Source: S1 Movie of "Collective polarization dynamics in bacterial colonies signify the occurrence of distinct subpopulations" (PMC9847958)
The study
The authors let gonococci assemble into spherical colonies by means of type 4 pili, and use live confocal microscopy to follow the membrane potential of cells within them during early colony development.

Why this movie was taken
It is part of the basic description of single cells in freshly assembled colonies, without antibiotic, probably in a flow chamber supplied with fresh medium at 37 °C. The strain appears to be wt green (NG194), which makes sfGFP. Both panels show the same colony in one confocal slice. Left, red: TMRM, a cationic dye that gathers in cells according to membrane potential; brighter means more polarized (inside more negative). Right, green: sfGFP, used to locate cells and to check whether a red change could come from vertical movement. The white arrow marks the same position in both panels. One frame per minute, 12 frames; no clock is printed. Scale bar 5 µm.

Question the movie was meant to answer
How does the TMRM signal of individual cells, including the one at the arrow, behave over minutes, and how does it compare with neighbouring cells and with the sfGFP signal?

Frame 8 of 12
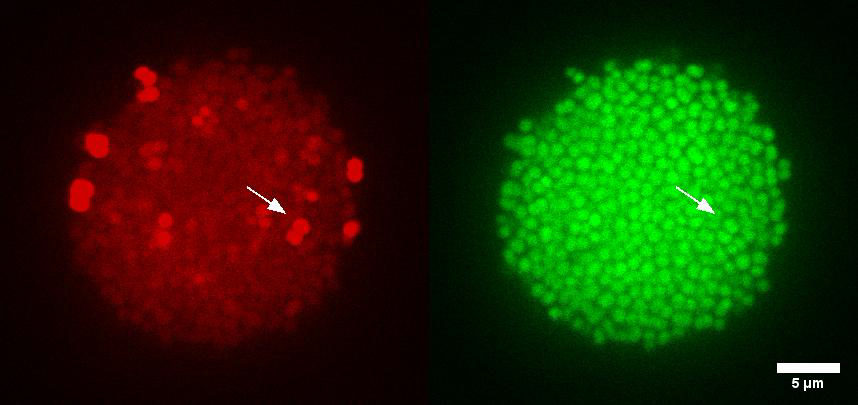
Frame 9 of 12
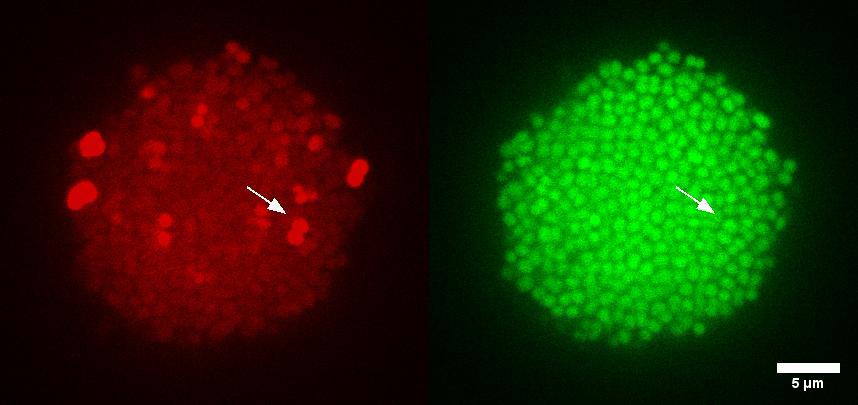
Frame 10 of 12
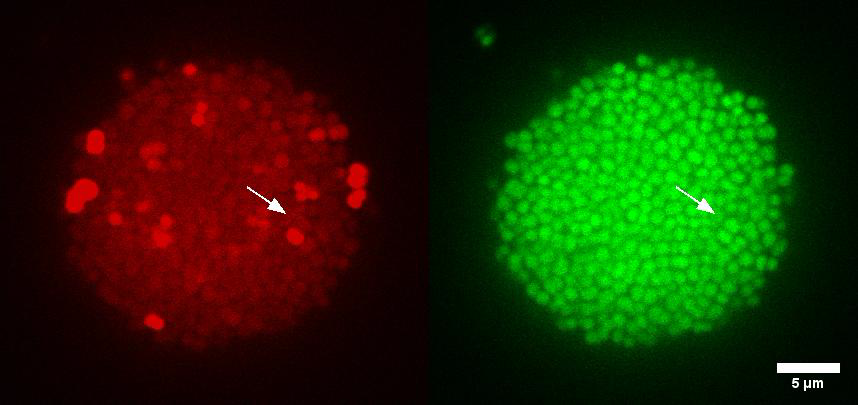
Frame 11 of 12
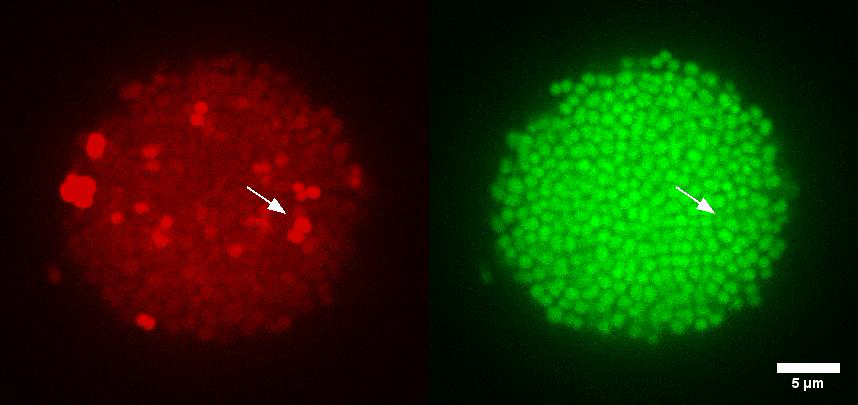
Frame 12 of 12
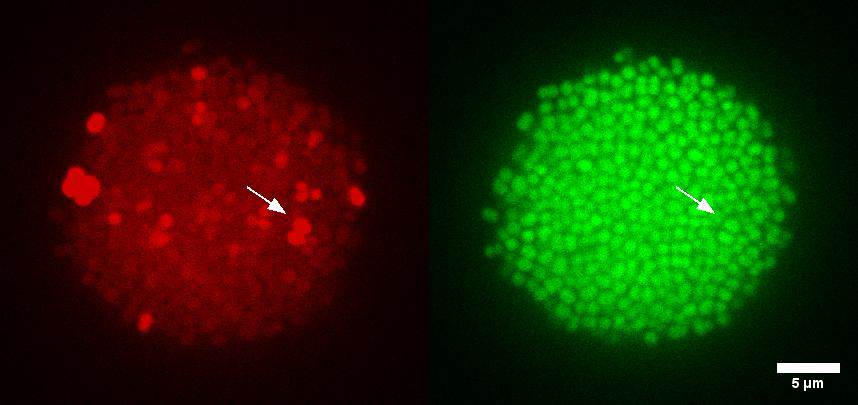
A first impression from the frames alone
One cell of a touching, polarized pair loses TMRM for about one frame and regains it, while its sister stays high. Seen: both cells are TMRM-rich up to frame 9, only one is in frame 10, and both are again in frames 11-12. By the earlier notes, sfGFP at the faded cell stays in place without a matching loss. Known: TMRM redistributes when membrane potential changes, so loss and return without sfGFP loss fits a reversible depolarization. Inference: touching cells, probably sisters, control their membranes separately, and the full return argues against death or a permanent leak. A brief ion flux, a pause in respiration or mechanical stress from pilus retraction could each do this. At one frame per minute, depth and kinetics are unknown.

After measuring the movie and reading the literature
One bacterium briefly depolarizes beside its bright partner
In a gonococcal colony, one cell of a touching pair loses its extra voltage-dye signal for a single one-minute frame and then regains it while its protein label stays steady; this is the "blinking cell" the authors made the movie to show and already plot.

Gonococci in a young colony differ widely in membrane potential, and a few interior cells hold much more TMRM than their neighbours. The arrowed cell is one of a touching bright pair. It is bright through frame 9, falls from about 208 to 130 display units in frame 10 and is back at 209 in frame 11, while its sfGFP stays at 230 and its partner's TMRM at 208. The red area above threshold goes from 217 pixels to 5 and back to 236. Among 55 interior cells tracked through the movie, only this one shows a one-frame dip of 50 units or more: 1 of 550 cell-frames. The other 111 of 166 could not be tracked.

What could not be tested comes first: there is no z-stack, second dye or faster imaging, and the other two movies (5 min steps, no sfGFP) cannot show a repeat. This is one event.

Could the cell simply have moved? Its green peak shifts by about 0.24 um, which counts somewhat against a static cell. But the surrounding green pattern holds as well as in other frame pairs, and in frame 10 none of 18 nearby cells is as bright in sfGFP, so a chance replacement is unlikely. Another bright cell dims in frame 8 with sfGFP falling from 240 to 180, the signature of movement, so the green control works; a rim dip in frame 11 is ambiguous. Panel means and registration rule out a faulty frame.

The best reading is a brief, partial depolarization to ordinary colony level (about the 70th percentile). The return argues against death or a lasting leak. That touching cells control their membranes separately is supported only for this pair in this minute; the authors note that diplococci appear correlated over about an hour. TMRM takes about 5 min to equilibrate after loading, so depth and speed are unknown. Ion flux, respiration and pilus force are untested.

The source paper already reports this. The legend calls it a blinking cell and links it to Fig iiA, which shows the same pair and plots about -104 to -95 mV and back with flat sfGFP. Similar transients are known in E. coli.

One undiscussed detail: in Fig iiA the partner looks brightest when the arrowed cell is dark (by eye). In the movie the partner's mean is unchanged because of the display plateau, though its thresholded area is then largest. Overlap or fluctuation explains this as easily. Overall: a real event, already the paper's own example.

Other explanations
1. The cell left the slice and a dim cell took its place, or the pair turned so that both bright cells overlapped (about 10%). For: the sfGFP peak shifts 3 px; in Fig ii A the remaining cell looks brighter and slightly oval at t=3 (by eye). Against: position and packing retained and return in one frame; 0 of 18 nearby cells has sfGFP that high in frame 10; the sister's green shape is unchanged. Not fully excluded without a z-stack. 2. Dye efflux or redistribution without voltage change (about 4%): the authors cannot exclude efflux pumps; untested. 3. Display, compression or frame artefact (about 1%): panel means steady, 1 of 550 tracked cell-frames affected, and the authors' figure shows the same event. 4. Imaging photostress as the trigger of a real depolarization: compatible with the best explanation, untested; laser power affects spiking in E. coli.

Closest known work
Nearest: PMC9847958 (opened): the same event, movie, cell and interpretation; nothing in the finding is left as new, except the partner's own trace, which is not discussed in the passages read. PMC8076557 (opened at passages): review describing Kralj 2011 voltage fluctuations and Bruni 2017 calcium transients in single E. coli; same kind of transient depolarization, different organism and sensor. PMC11928028 (opened at passages): E. coli spiking under blue light with ThT and TMRM, noting earlier second-long transients without coordination between cells; differs in organism and light stress. PMC3691265 (search abstract only): gonococcal pilus speed depends on proton motive force. PMC11114223 (search abstract only): proton motive force dynamics in single bacteria under a light-driven pump.

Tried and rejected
Dropped, dimmed or repeated frame: rejected by steady panel means. Panel misregistration: rejected. Local reshuffling or replacement by a neighbour: disfavoured, not excluded. Many similar blinks: the unrestricted search was dominated by rim cells moving in and out, with sfGFP changing too; in the interior 1 of 550 tracked cell-frames has a dip of 50 or more. One rim dip in frame 11 stays ambiguous, so I do not claim this is the only depolarization. Repeats in S2 and S3: not testable.

